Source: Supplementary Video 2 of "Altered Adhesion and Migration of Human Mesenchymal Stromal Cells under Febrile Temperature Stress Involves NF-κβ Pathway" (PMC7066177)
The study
The authors culture mesenchymal stromal cells from Wharton's jelly of the human umbilical cord (WJ-MSCs) at 37 °C or at a fever-like 40 °C, and test what the temperature does to cell shape, adhesion to plastic, migration and gene expression.

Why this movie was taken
Videos 1 and 2 are the live recordings for the migration comparison, one of control cells and one of cells exposed to 40 °C for 48 h. The caption does not say which is which; from the order in the text this is probably the 40 °C culture, but that is not certain. Single panel, differential interference contrast (DIC), grey, no fluorescent marker. Cells were seeded sparsely (4000 per cm²) in a glass-bottom dish and filmed in a chamber with 5% CO2. The paper states one frame per minute for about 3 h; the file has about 275 distinct frames, so the exact duration is unsure. No clock or scale bar is visible in the frames supplied.

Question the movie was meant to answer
How do individual cells move over a few hours at this temperature, in speed, direction and path?

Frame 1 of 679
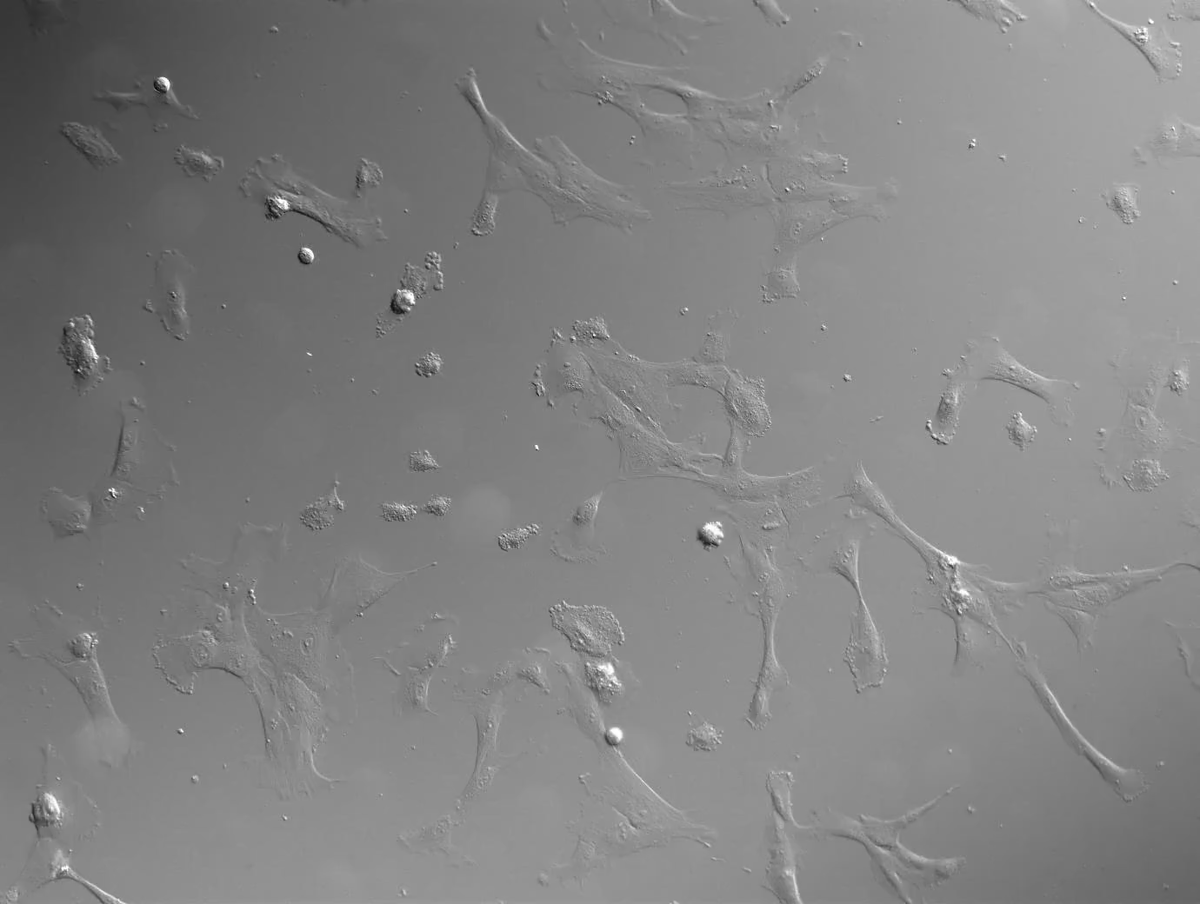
Mesenchymal stromal cells from umbilical cord are fibroblast-like crawlers, and this recording asks how heat, or its absence if this is the control, alters their path and speed. In such cells generally, actin polymerisation pushes out a thin lamella, integrins anchor it to the substrate, and myosin II contraction drags the body forward while rear adhesions release. A fever-like temperature could act on any of these steps, through adhesion turnover, cytoskeletal tension or protein folding.

At the start, many cells are firmly attached and under tension: they are spindle-shaped or multipolar, with smooth, inward-curving edges strung between anchored tips, as expected where contractile actin bundles pull against adhesions. Broad lamellae are so thin that they give almost no DIC relief, while nuclei stand out in the thicker cell centres. Although seeded sparsely, many cells touch or overlap in groups, so neighbours may constrain their paths.

The population is uneven. Scattered among the spread cells are small, granular, compact bodies with knobbly margins, and a few highly refractile round ones. These may be poorly spread, retracting or dying cells, and the round ones could also be mitotic; one frame cannot decide. Nor can it show which protrusions are advancing and which are trailing tails.

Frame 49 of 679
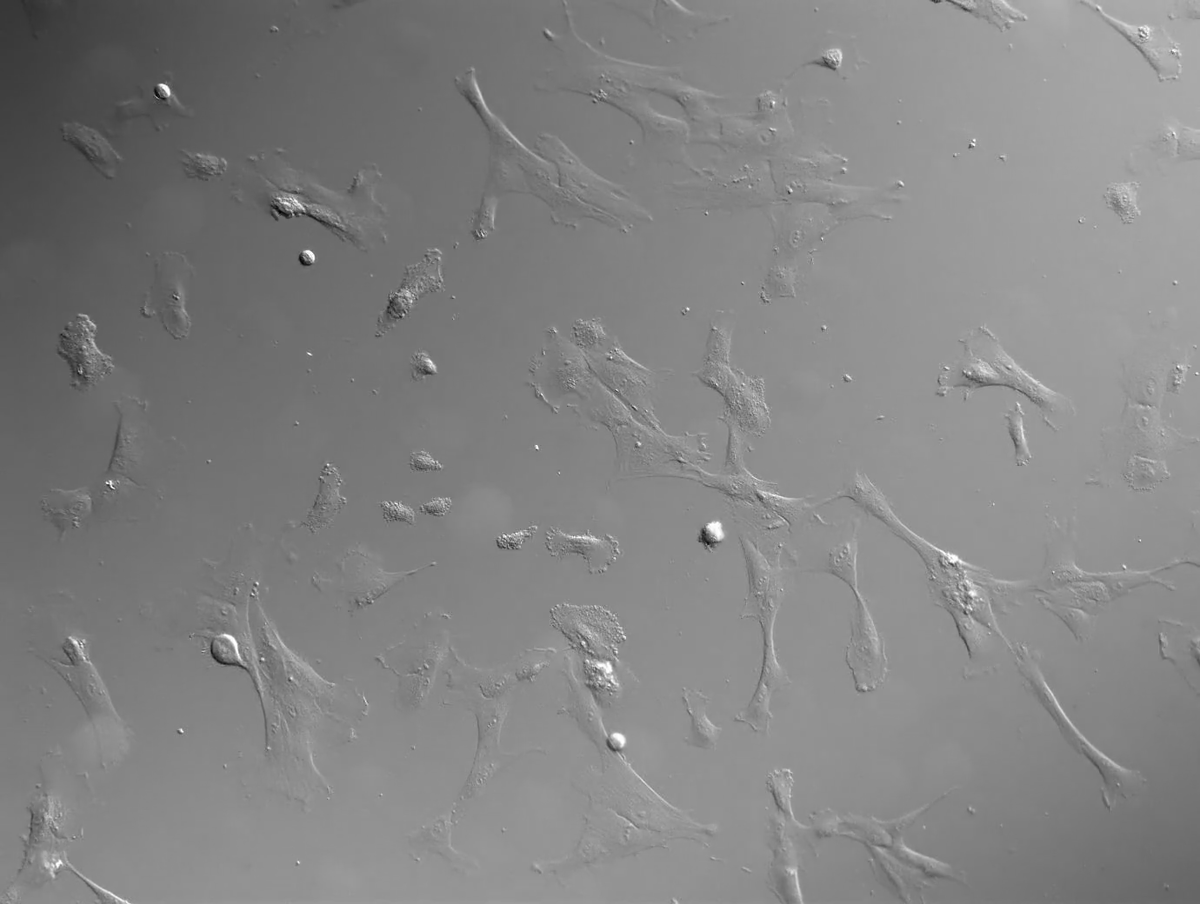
The cells are reshaping mainly by letting go and spreading again, with fast retractions and slower re-extension. In the lower-left cluster, one cell pulls in its ruffled lobe early and becomes a smooth ball still tethered to its neighbour. Mitotic rounding fits this well, but no division is visible, and detachment or injury remains possible. Beside it, a link between two spread cells gives way: one becomes separate, while the other's edge draws in and then pushes out a fresh lamella. Stored myosin tension outpulling local adhesions, followed by renewed actin-driven protrusion, would probably explain that sequence. The arching bridge in the central group is lost too, and the arched cell to its right withdraws a limb before fanning out again.

Several compact cells elongate or spread, and one refractile body flattens, so my earlier suggestion of dying cells does not fit these. The largest spindle cells barely move, consistent with stable adhesions at their tips.

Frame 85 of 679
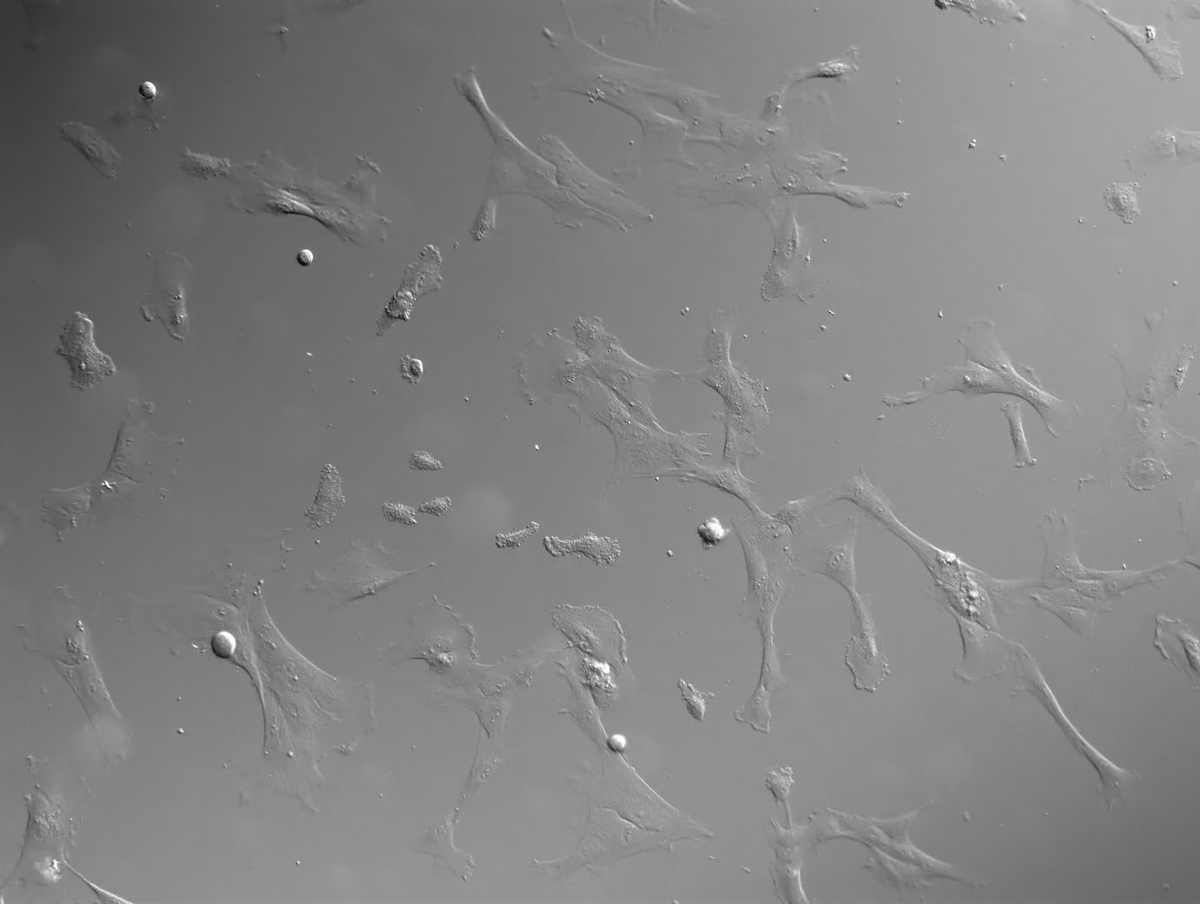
The cells continue to remodel more than they travel: protrusion and contraction alternate within single cells while most bodies stay near their starting places. Beside the lower-central cluster, one cell abruptly gathers its thin sheet into a compact mound, then sends out a fresh ruffled lamella. The mound comes first and the fan follows more slowly, so actin-driven spreading probably resumes from adhesions that survived the contraction. Nearby, a small isolated cell narrows and then shrinks, with no new front yet.

Other cells are gaining substrate. The arched cell at right extends a long process away from its body, and the refractile cell near the upper group flattens and elongates, again arguing against death there. The compact granular cells hardly move, so poor spreading does not by itself make a cell fast.

The tethered ball has lost its teardrop neck and become rounder. Mitotic rounding remains plausible, but it has not divided.

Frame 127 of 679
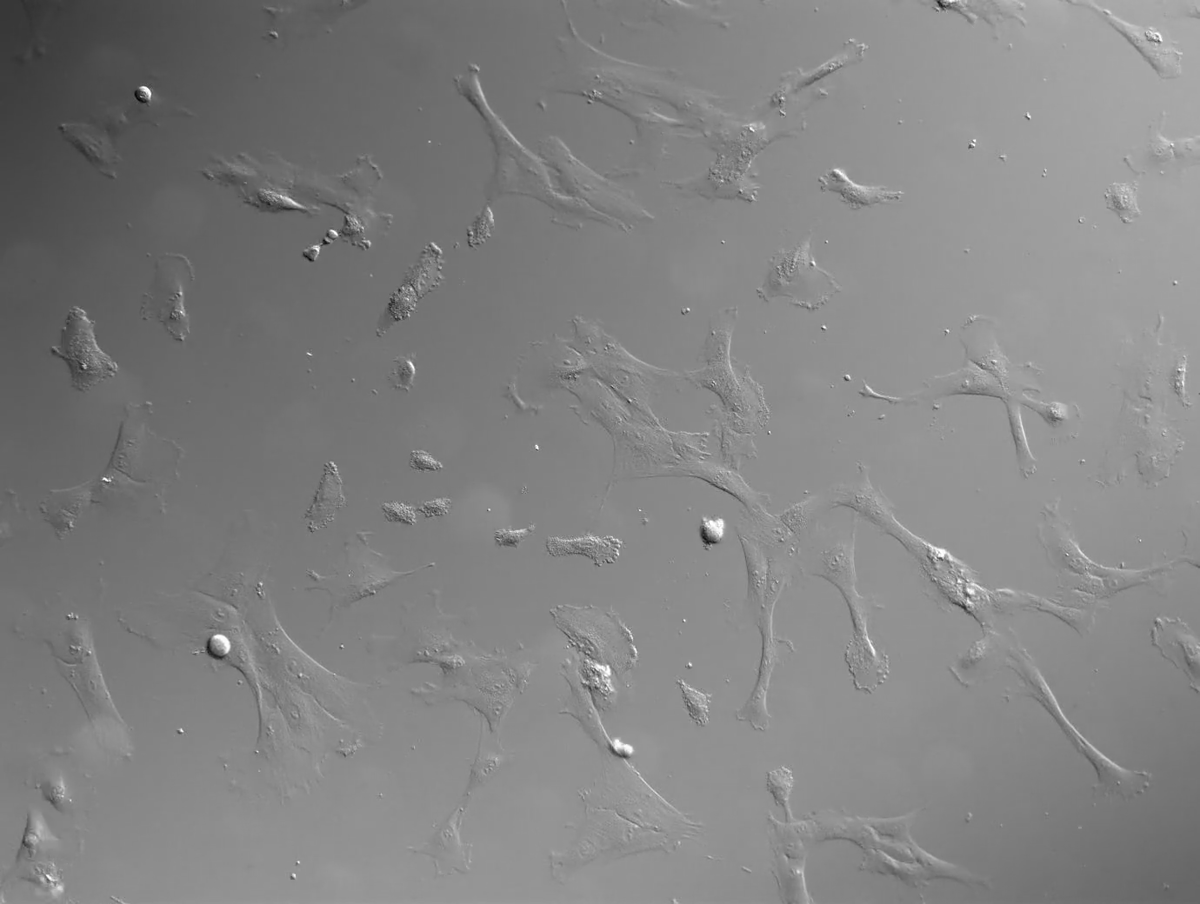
The upper group comes apart in two quick steps rather than one. The arm reaching right thins at its neck and separates first, between about frames 105 and 111, curling into a thick rear. By frame 117 the cell below has lost its stalk but kept its fan-shaped lamella, and the lower-right sheet has drawn back into a compact, granular mass. The order suggests that load passed from the first failed link to the remaining ones until they failed too, although independent failures are possible. Myosin contraction is the probable driver. For the lower cell this resembles tail release, though its body barely travels afterward.

The small round cell beneath the upper-left spread cell probably divides. It turns oval near frame 97, is cleft by 105, and becomes two bodies of about equal size by 111, which then move apart with a thin link between them. That order is what a cleavage furrow followed by an intercellular bridge would produce, and it fits poorly with blebbing. The round cell on the lower-central cell's edge also turns two-lobed at the end. Without labelled chromosomes, neither is certain; respreading daughters would strengthen both. The larger tethered ball stays undivided.

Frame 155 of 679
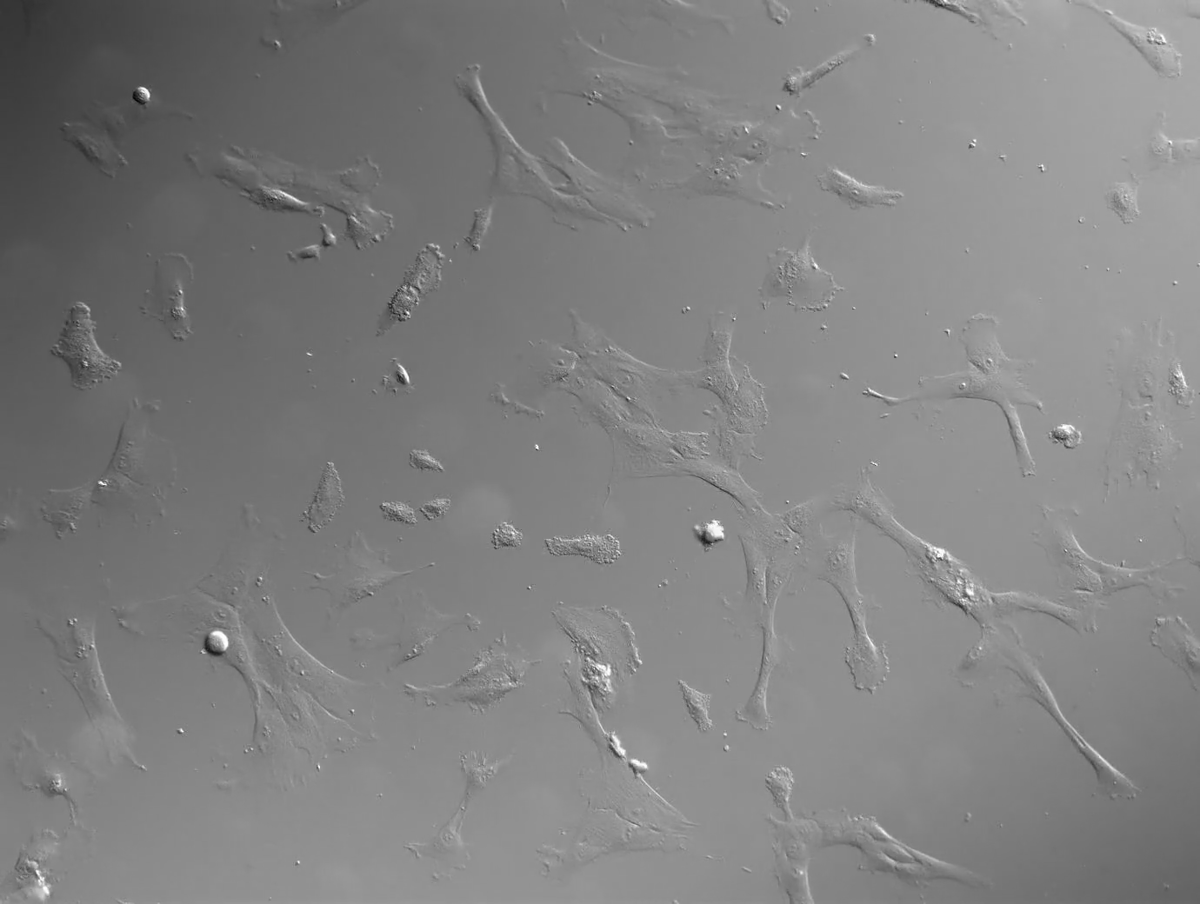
Two probable divisions move forward. The small bodies beneath the upper-left spread cell stay close, flatten and elongate, which favours daughters re-adhering after cytokinesis over fragmentation. On the lower-central cell's edge, the two lobes draw apart early into bodies of similar size and become irregular but remain refractile, so that pair is less certain. The larger tethered ball still does not divide.

Around them, attached cells repeat the release-and-respread cycle. Left of the lower-central cell, a stalk joining two cells gives way late and abruptly: the upper cell gathers into a granular spindle and the lower one recoils toward its remaining foot. Both sides shortening suggests that the link carried tension, probably generated by myosin II. In the upper group, the contracted sheet slowly spreads again with a ruffled front, while the separated upper-right arm draws in its inner end and shortens into a compact rod.

At right, the arched cell loses contact early with the body at its limb tip, which rounds and then becomes a knobbly mass; detachment, injury or mitotic entry could explain this.

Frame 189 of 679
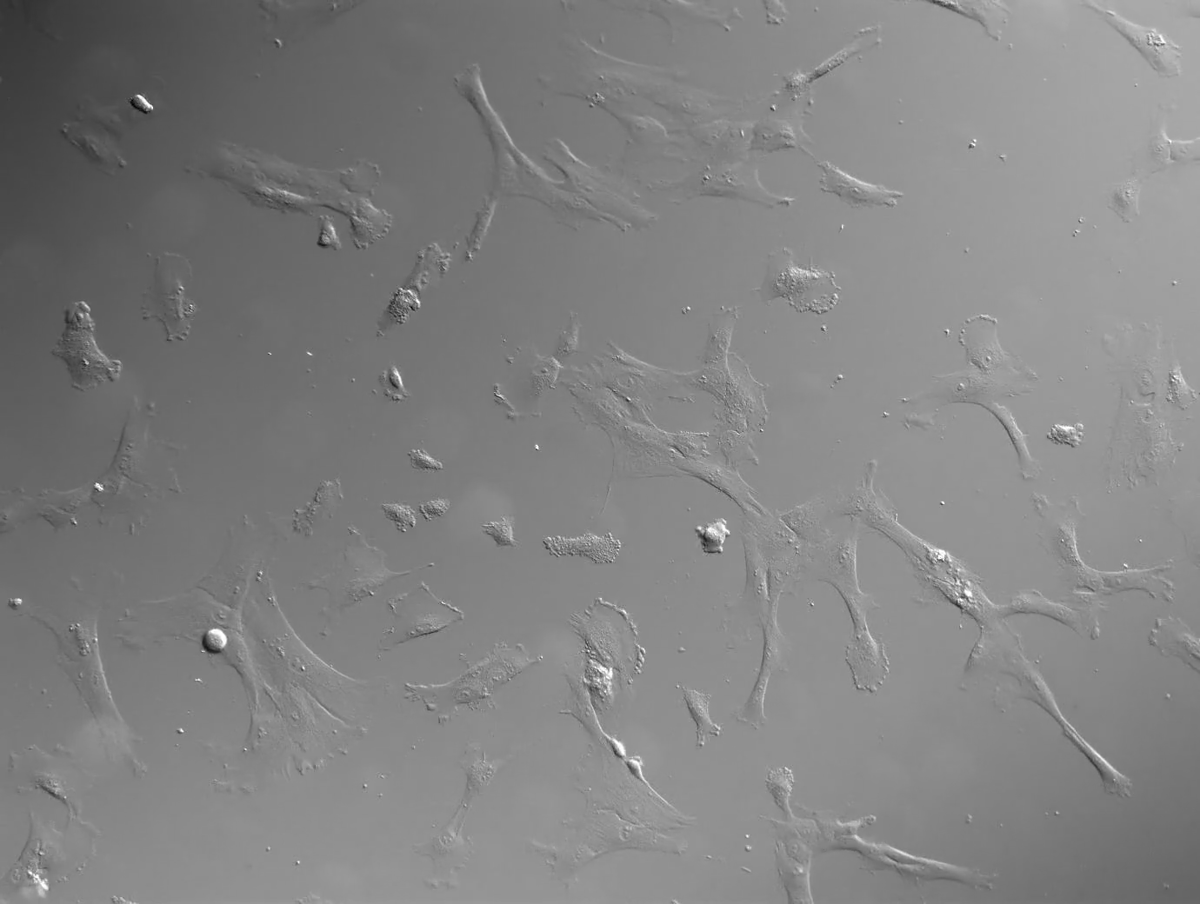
Contacts between cells are being remade as well as broken. In the upper group, the sheet spreads back toward its former neighbours: a thin process reaches the cell on its right around mid-interval, and the compact rod also rejoins its edge by the end. This suggests that the earlier recoil left adhesion and actin-driven protrusion intact. Elsewhere, release is not always sudden. The arched cell draws in its long left process gradually through the interval, its blunt tip creeping toward the body, as slow retraction against persisting adhesions would produce. Late on, the left end of the central group begins to pinch away, probably by contraction outpulling weak adhesions.

The refractile ball at upper left lengthens and becomes indistinctly two-lobed, possibly an early furrow. The pair on the lower-central cell's edge smooths and tapers along it, as re-adhering daughters might. However, the two bodies beneath the upper-left spread cell draw together into what looks like a single compact body. A furrow that regressed, so that cytokinesis failed, or daughters overlapping could explain this; one image plane cannot separate them. The tethered ball remains undivided.

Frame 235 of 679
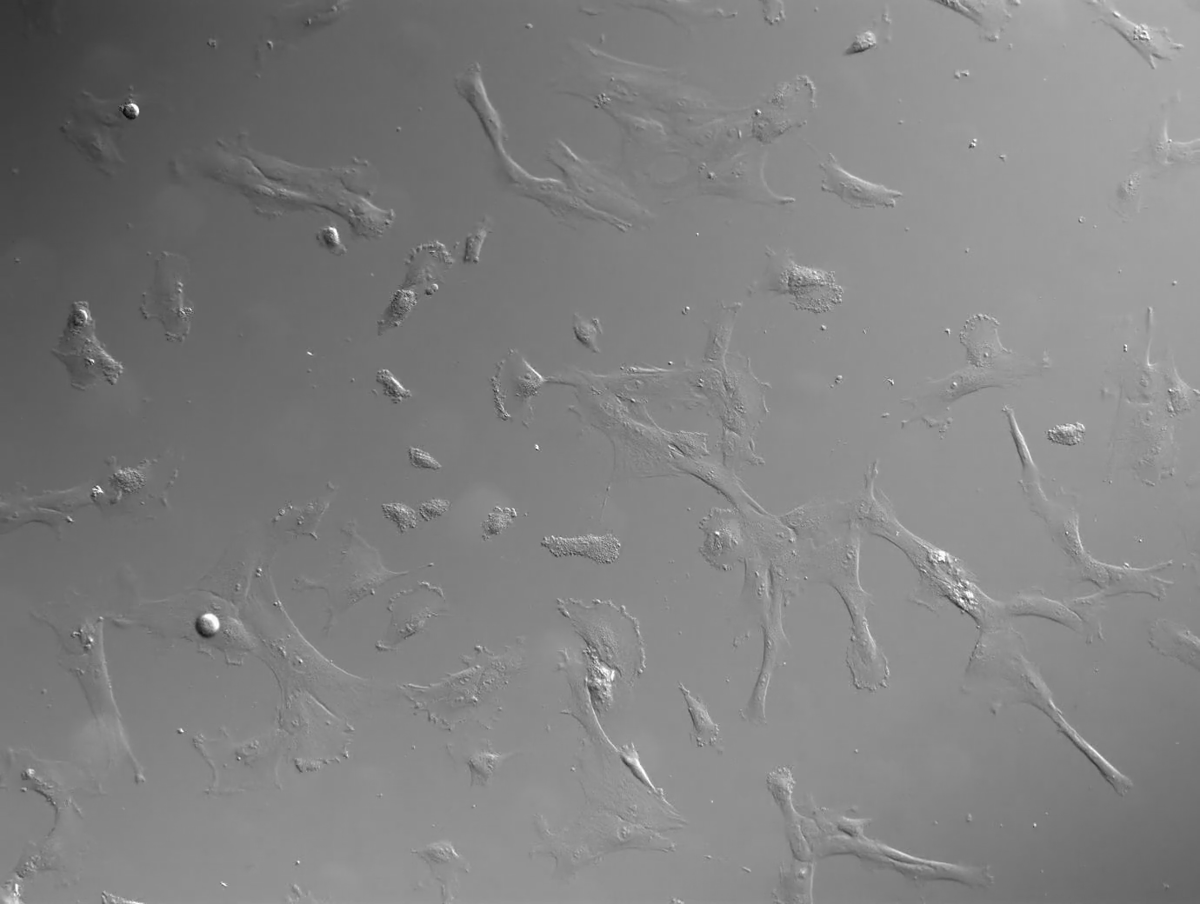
Attached cells are now shedding whole limbs, and some of the pieces stay on the substrate. The three-armed cell in the upper group loses its lower arm quickly; the arm balls up and then elongates as a separate small body. The rod on the nearby sheet and a stub above the central group also end as isolated bodies. Myosin tension probably severs thin necks while distal adhesions hold. Some small bodies may therefore be cell fragments rather than cells, although separating overlapping cells would look similar.

At right, the arched cell's limb comes away but remains continuous with the cell below, perhaps its true owner. Spreading also continues: the refractile body beside the central group flattens into a ruffled disc, and the group's pinched left end fans outward.

The ball at upper left, which had lengthened, becomes round again without separating into two, so any furrow there was not completed. The two lobes on the lower-central edge, which had been clearly apart, draw back into one smooth spindle that later puts out a ruffled end. Regression of a furrow would fit that pair, but two flattened daughters lying together would look the same. The tethered ball is still undivided, so ordinary mitotic rounding is less convincing.

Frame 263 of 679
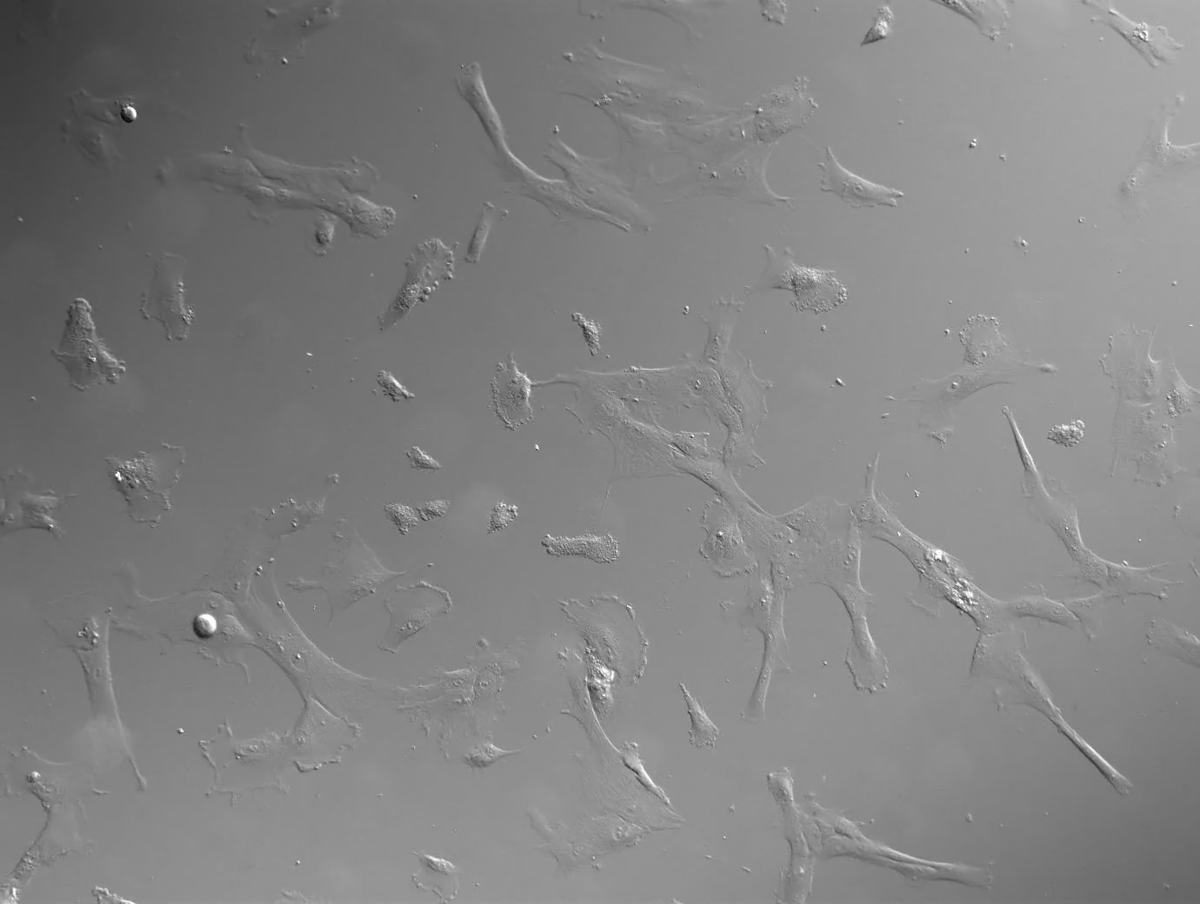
Tension between attached cells is released again, and several rounded bodies settle back onto the substrate. At the left edge, the long cell loses its hold on its granular neighbour in one quick step mid-interval. It recoils into a compact body, while the neighbour is freed and its thin sheet broadens on the far side. Myosin-driven recoil of the rear with actin-driven advance at the front would fit, but the neighbour's body moves only slightly. At about the same time, the lower-left cluster's lower limb narrows to a stalk with a concave edge, probably because contraction outpulls weak adhesions between its anchored feet.

Spreading is slower: the refractile body beneath the upper-left cell flattens and meets that cell's edge, and the two-part body to its right smooths into one elongated cell with a ruffled front. The latter suggests one unevenly contracted cell, though overlap remains possible. A small isolated body above the central group shrinks into a knobbly form instead. The tethered ball is unchanged and undivided.

